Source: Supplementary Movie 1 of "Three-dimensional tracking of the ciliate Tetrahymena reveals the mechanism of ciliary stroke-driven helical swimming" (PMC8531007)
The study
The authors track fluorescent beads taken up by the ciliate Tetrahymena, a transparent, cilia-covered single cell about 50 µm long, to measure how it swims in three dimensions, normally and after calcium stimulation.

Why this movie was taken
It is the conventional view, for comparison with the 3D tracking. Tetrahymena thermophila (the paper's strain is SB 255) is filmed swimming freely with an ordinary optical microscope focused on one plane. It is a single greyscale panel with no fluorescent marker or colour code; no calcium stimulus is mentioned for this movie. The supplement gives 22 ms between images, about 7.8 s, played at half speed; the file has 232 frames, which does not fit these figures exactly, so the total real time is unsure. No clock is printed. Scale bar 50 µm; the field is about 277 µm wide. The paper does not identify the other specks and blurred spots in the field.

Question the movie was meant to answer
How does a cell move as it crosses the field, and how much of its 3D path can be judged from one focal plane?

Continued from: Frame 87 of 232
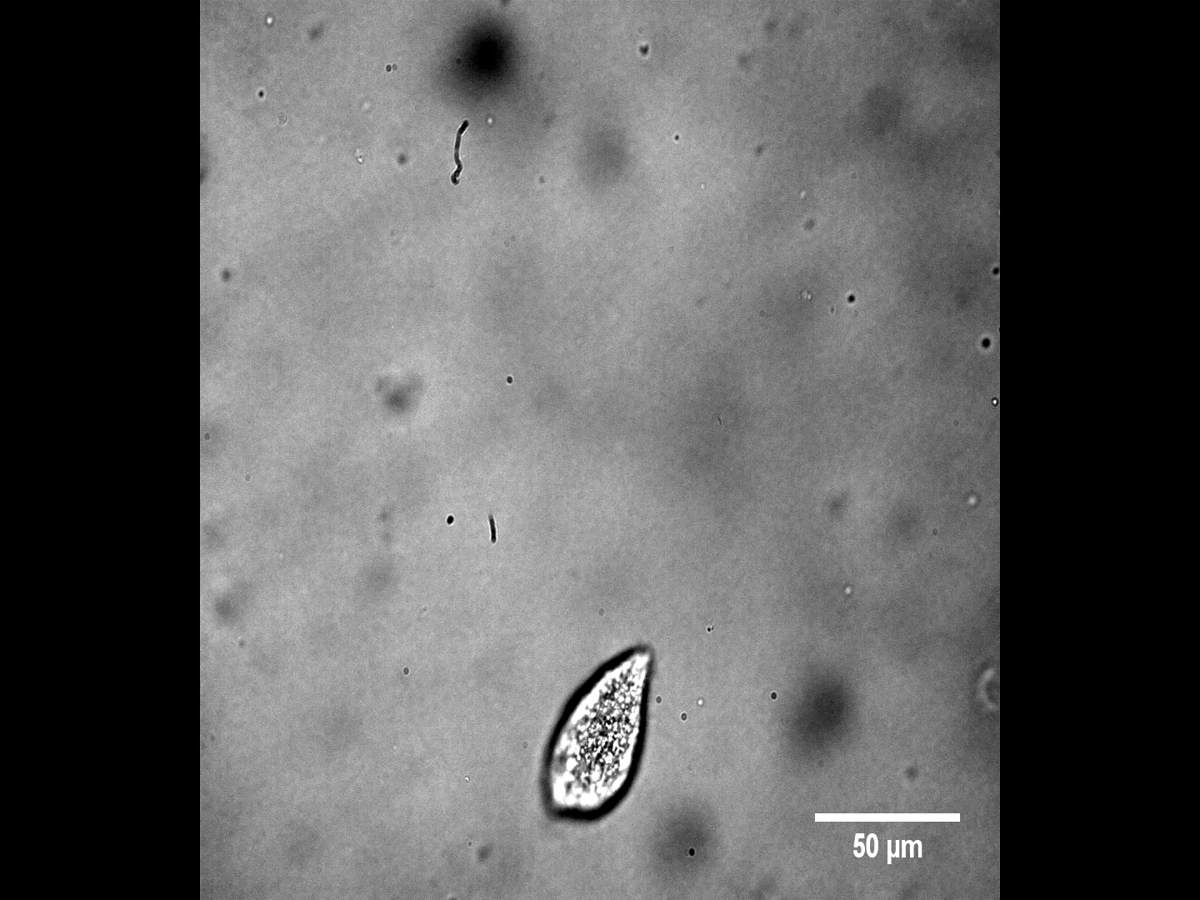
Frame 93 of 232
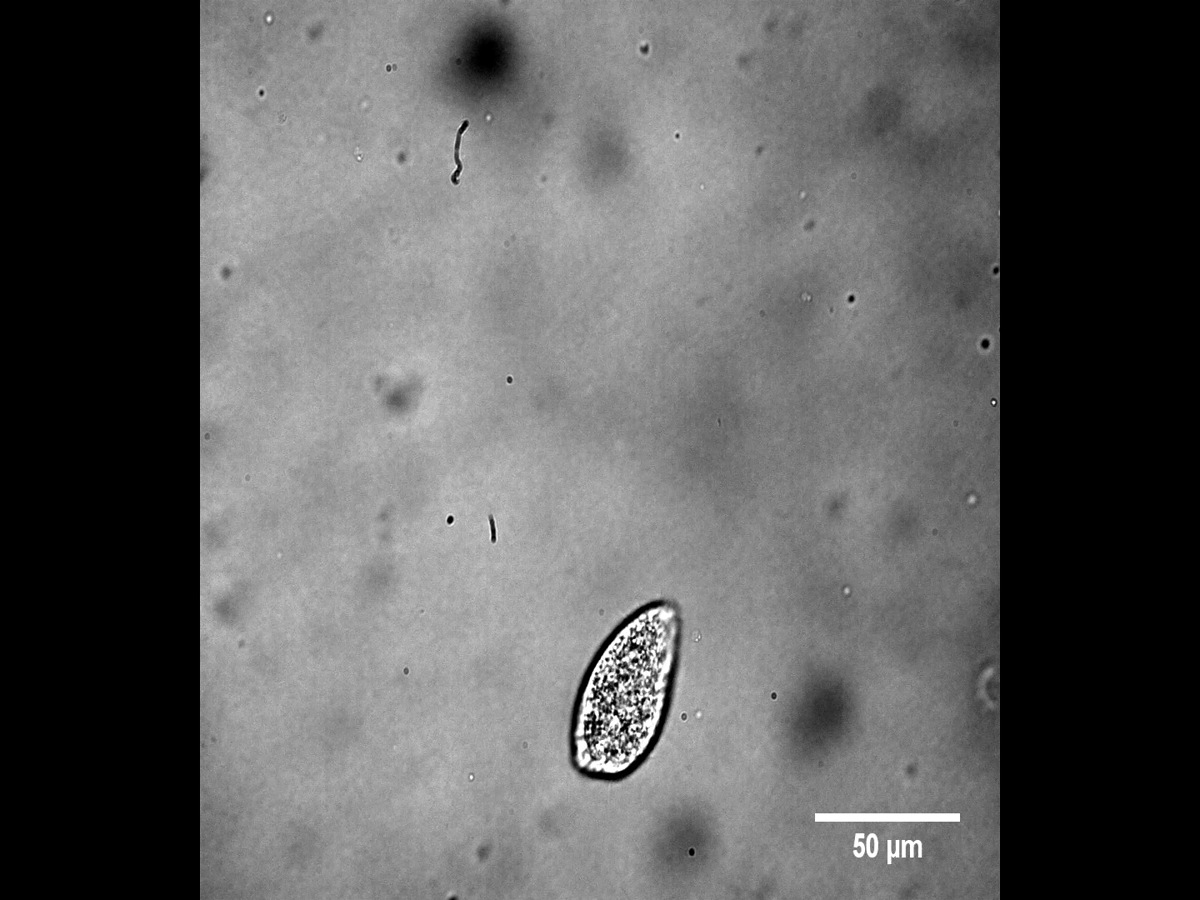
The Tetrahymena cell's ciliary current shows more clearly now, because its front is passing free specks that move backward while the cell moves forward. One beside the front slides about 5 µm inward and rearward, ending roughly 6 µm from the flank, and blurs as if carried out of focus. Another farther back shifts about 4 µm rearward. This fits cilia pushing water toward the rear, the force that drives the cell. A dark dot is overlapped by the flank without moving, so it is probably at another depth, on glass or in the optics.

The cell advances about 15 µm, roughly 78 µm/s at the stated timing. Its axis steepens only about 4° while its path steepens by about 9°, so the two come almost into line. The swing of the body is therefore slowing while the path catches up, as a wobble or a curving path could do.

The pointed tip becomes blunt, the straighter flank bulges outward and a pale streaked area appears just inside that flank at the front. Granules sharpen across the body as the dark rim thins. Continued rolling is likely, with some change of depth or tilt, but one plane cannot separate them.

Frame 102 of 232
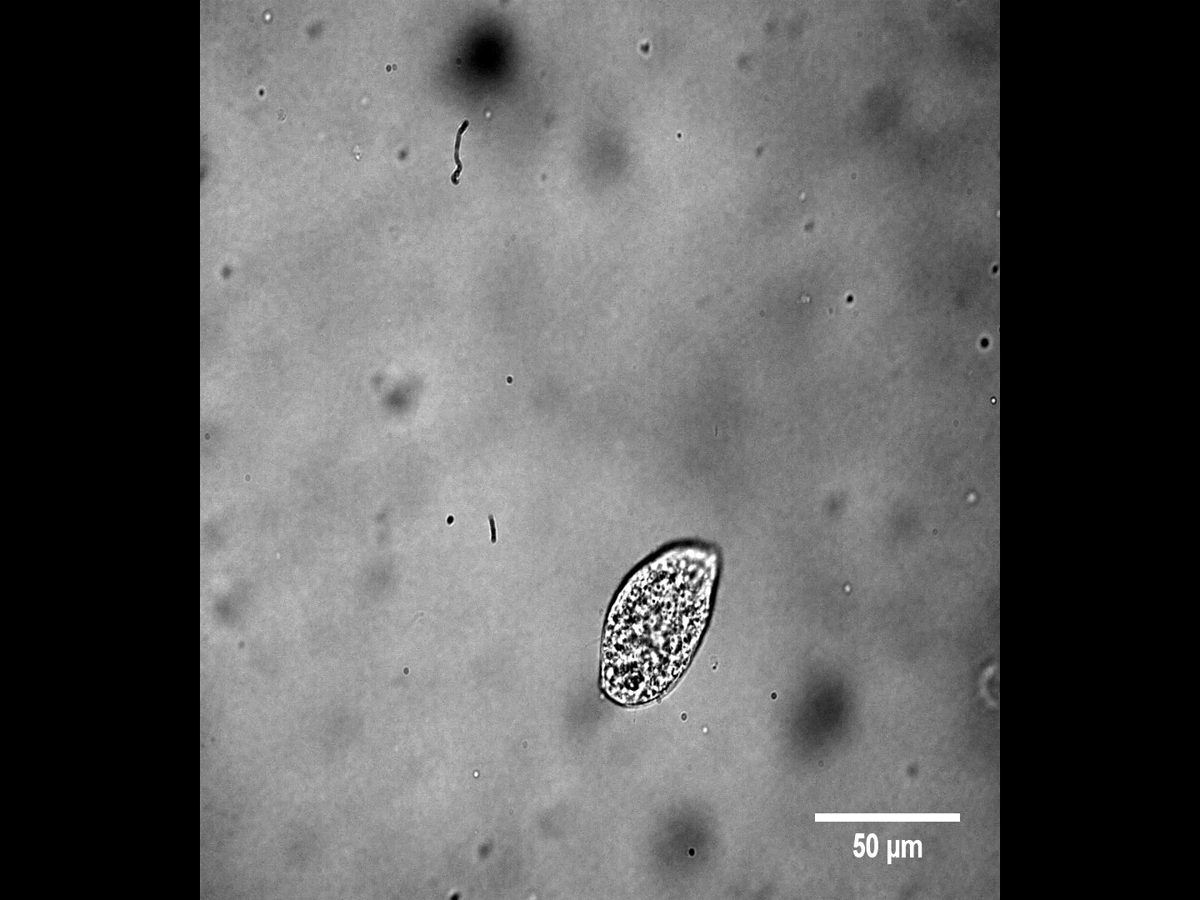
The Tetrahymena cell now shows its rolling directly. The pale, lengthwise-streaked area at the front, first seen beside one flank, moves to the middle of the front by about frame 102, as a surface feature carried round by a turning body would. It might be the ciliature near the mouth, which lies close to the front in Tetrahymena (PMC6813674), but no oral structure is resolved.

Swimming continues without pause or reversal: the midpoint advances about 22 µm in nine frames, roughly 75 µm/s at the stated timing. The axis swings back by about 10° after its long steepening, while the path stays steep, so the body now points about 8° flatter than it travels. This reversal favours the wobble of helical swimming over a one-way turn. The dark rim thins mainly at the rear while staying heavy at the front, so the two ends probably lie at different depths. A few fine hairs stand out from the rear flank from about frame 101, probably cilia, and a tiny dot rides along at the rear tip.

A free speck beside the front moves about 10 µm rearward and outward, and another farther back about 5 µm, as expected if cilia and the advancing body displace water. A blur emerges behind the rear, probably the one crossed earlier, again showing no contact.

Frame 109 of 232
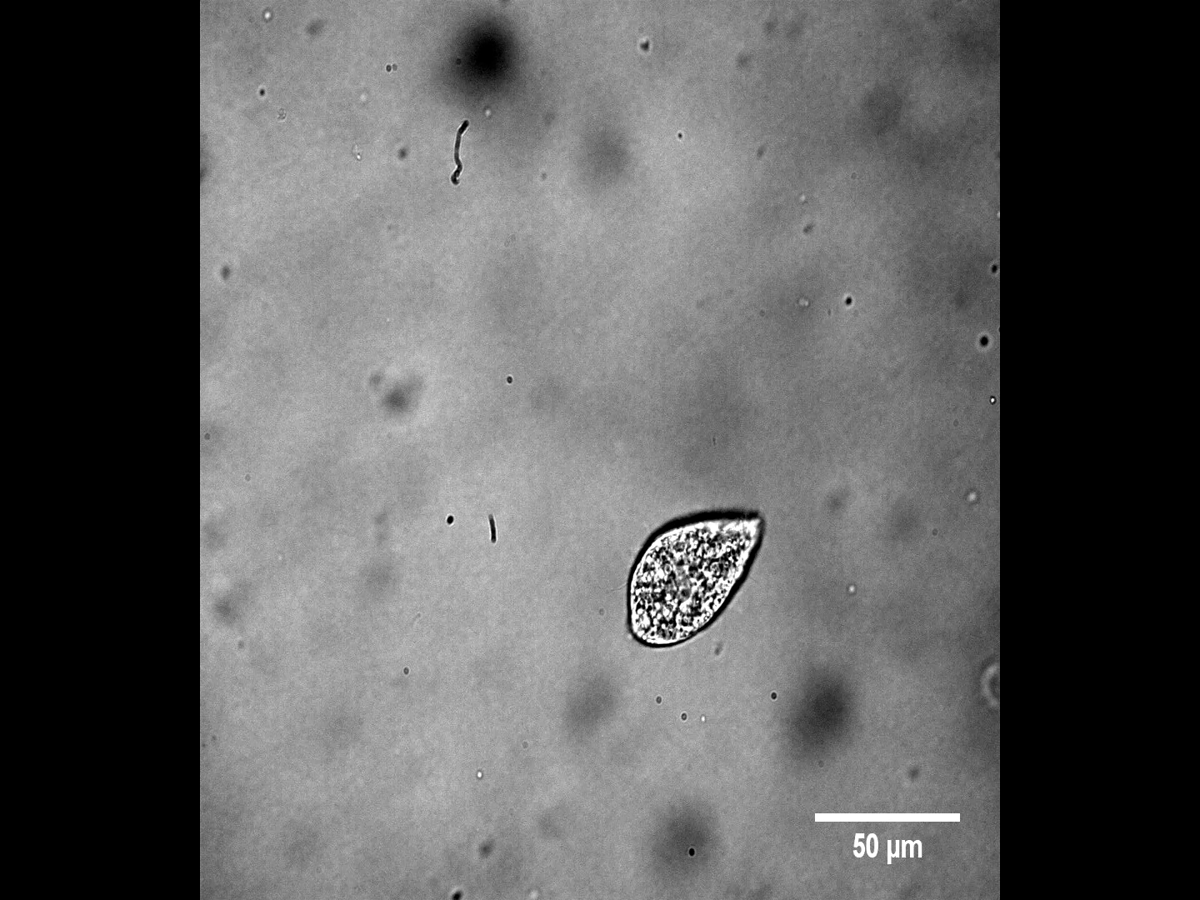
The Tetrahymena cell keeps rolling as it swims: the pale streaked area crosses from the middle of the front to the flank opposite the one where it first appeared. Such a sideways passage across the visible face is hard to explain by focus or tilt alone. It amounts to something like half a turn since about frame 93, though one plane does not tell whether the near or far face is in focus, and so not the direction of roll.

The backward swing of the axis speeds up, flattening by about 16° in seven frames against about 10° in the previous nine. The path now flattens too, by about 13°, and lags the axis by roughly 10°. The midpoint advances about 17 µm, roughly 70 µm/s at the stated timing, so thrust appears steady while heading changes. This strengthens the case for an oscillating, probably helical path, though no full cycle has been followed. The tip sharpens and the dark rim thickens again along the front and rear, so the view or depth is changing, but the cell keeps its length.

The free speck that had moved rearward now lies beside the retreating rear and moves about 4 µm forward, and another behind the cell about 3 µm. Both were probably drawn into its wake, while nearby fixed dots stay put.

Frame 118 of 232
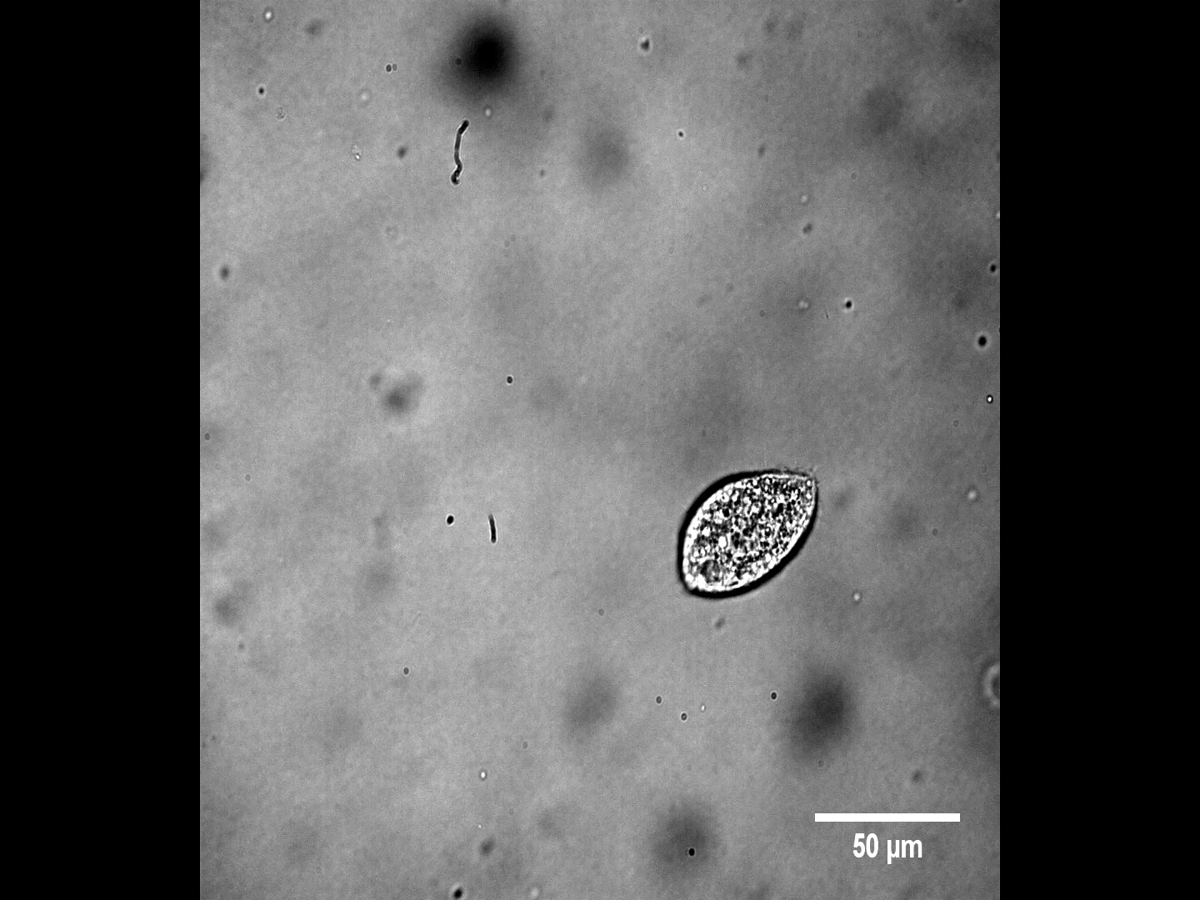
The Tetrahymena cell keeps swimming forward, and more of what are probably its cilia become visible: a fine fringe appears along the front flank from about frame 113 and persists, though no beat can be followed at this frame interval. The cell advances about 22 µm, roughly 76 µm/s at the stated timing, so thrust seems steady. Its axis flattens only another 8°, while the path flattens by about 17° and comes into line with it. The rapid swing has slowed and the path has caught up, as expected near one extreme of a wobble, though an ending turn would look similar.

The pointed front, hollowed on the flank that the streaked area had reached, fills out into a blunter spindle. This fits a depression near the mouth first turning into profile and then out of view. A rounded body appears near the rear flank from about frame 115 and slides about 2 µm toward the midline, as rolling would carry it. It could be the contractile vacuole, which lies at the rear in Tetrahymena (PMC6813674), or a food vacuole.

A speck behind the cell follows about 7 µm forward while fixed dots stay put, strengthening the case for a wake. One ahead and to the side moves about 3 µm outward, consistent with displaced water.

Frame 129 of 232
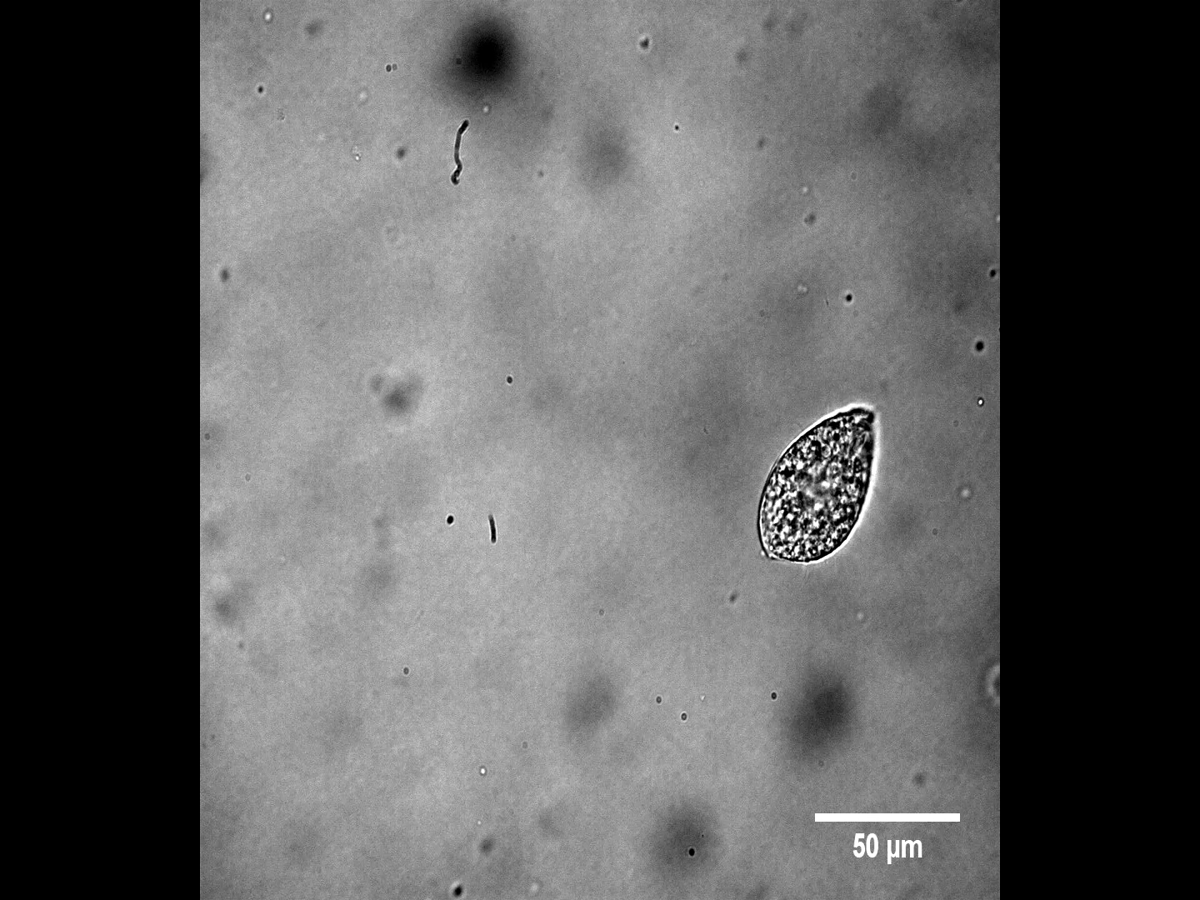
The Tetrahymena cell keeps swimming forward at about 78 µm/s in projection at the stated timing (roughly 29 µm in eleven frames), while its axis swings back the other way, steepening about 21° and moving about 11° ahead of the path. Steepening, flattening and steepening again make a real oscillation, and the path weaves with it a few frames behind. This is the strongest support yet for a helical path over a single turn. The half-swing from steepest (frame 92) to flattest (frame 118) suggests a cycle of some 50 frames, or about 1.7 s at the stated timing, but handedness and depth remain hidden.

The thick dark rim thins to a fine line, and a bright halo develops along the front and one flank. The cell is therefore probably crossing the focal plane, those parts first. The rounded rear body keeps sliding toward the midline and fades by about frame 123, through rolling, defocus or, if it was the contractile vacuole, emptying. A smoother central patch then appears, possibly the macronucleus. Probable cilia show briefly along the rear flank around frame 127.

A speck trailing the cell moves about 8 µm forward, again fitting a wake.

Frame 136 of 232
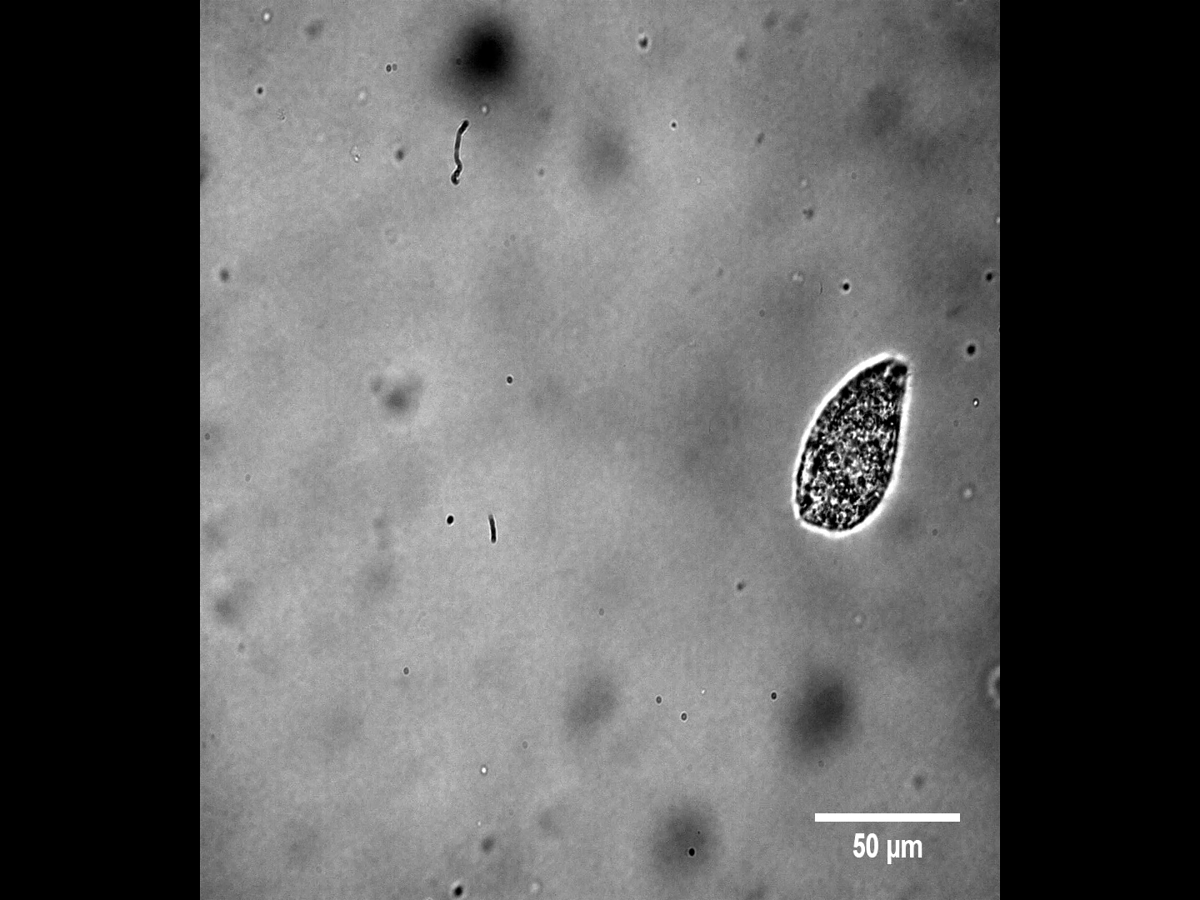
The Tetrahymena cell keeps swimming at about 70 µm/s in projection at the stated timing (roughly 15-16 µm in seven frames) while moving through the focal plane. The bright halo, first limited to the front and one flank, reaches the rear and opposite flank by about frames 133-136. The front therefore probably crossed first, with the rear following and the whole cell now to one side of focus. Whether that is above or below cannot be told.

The axis steepens another 12-13° and the path about 16°, so the body still leads the path, now by about 7°. The front flank straightens and a notch shows on the side where the streaked area had first appeared, at about frames 133-136. The same asymmetrical front therefore seems to be turning back into profile, as a roll in step with the wobble would bring it. The smooth central patch fades, through rolling or loss of focus. The outline grows slightly in both length and width, which the halo can explain.

A speck behind follows about 4 µm, again fitting a wake. Ahead, one speck moves about 4 µm away while another moves about 2 µm inward, so the flow at the front is not simply suction; their depths are unknown.

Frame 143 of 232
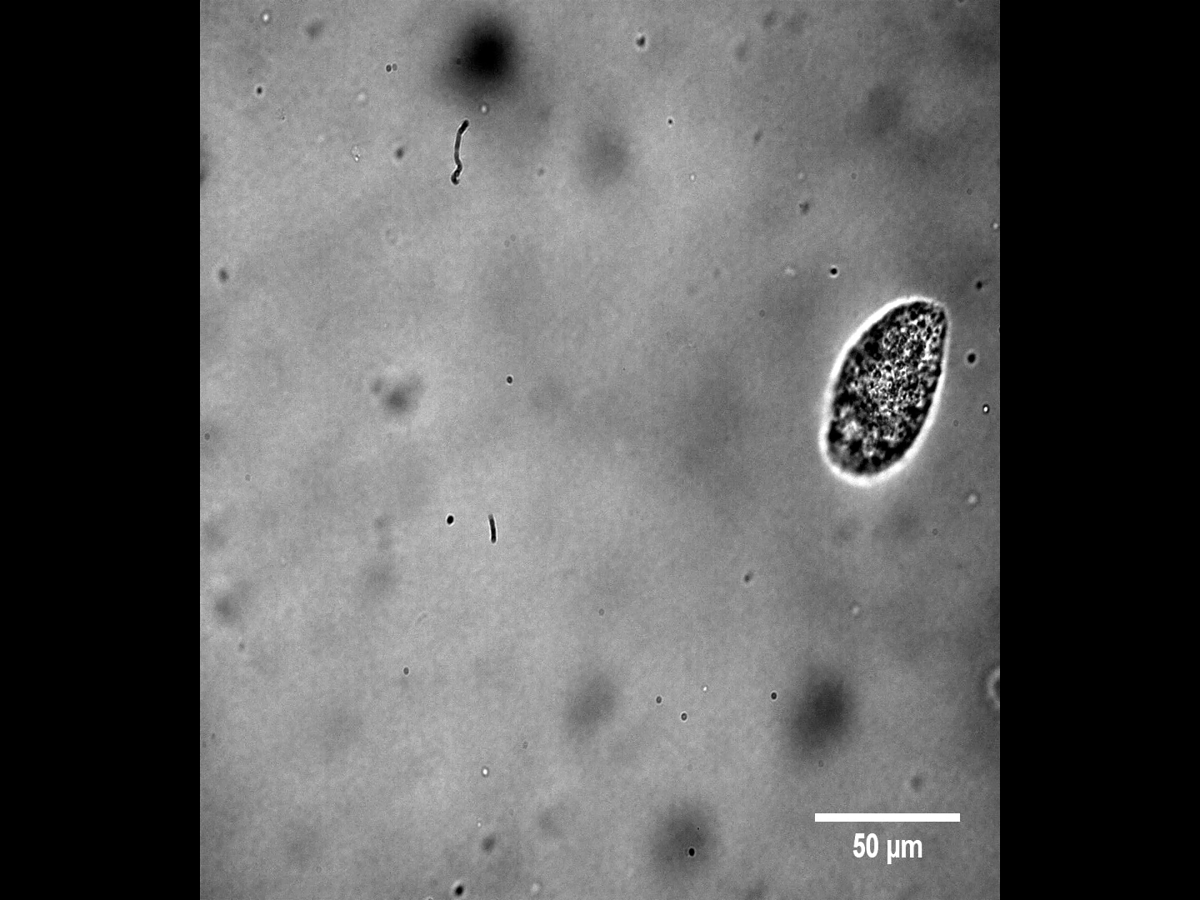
The Tetrahymena cell keeps swimming forward while its axis stops swinging, as expected at an extreme of the wobble. The axis reaches its steepest, about 58° from the horizontal, around frame 138, some 46 frames or 1.5 s after the previous steepest point at the stated timing. One full cycle has therefore been followed, and the two extremes agree to within a degree. The path catches up to within a few degrees. The midpoint advances about 17 µm, still roughly 70 µm/s, so the heading reverses without any change in ciliary thrust.

The pointed front broadens, and a pale rounded body near the rear flank becomes distinct around frame 141, then blurs. It may be the one seen at frame 118. Contractile vacuoles in Tetrahymena typically take many seconds to refill, so rolling or focus is likelier than a pump cycle, and the earlier suggestion of emptying weakens. The halo thickens around the rear and one flank while granules stay crisp nearer the front, so the two ends probably still differ in depth.

Ahead, one speck moves about 5 µm outward; on the other side, specks move 2-4 µm rearward and outward. Distant ones shift less. This suggests the body pushes water aside while cilia drive it back, though the specks' depths remain unknown.

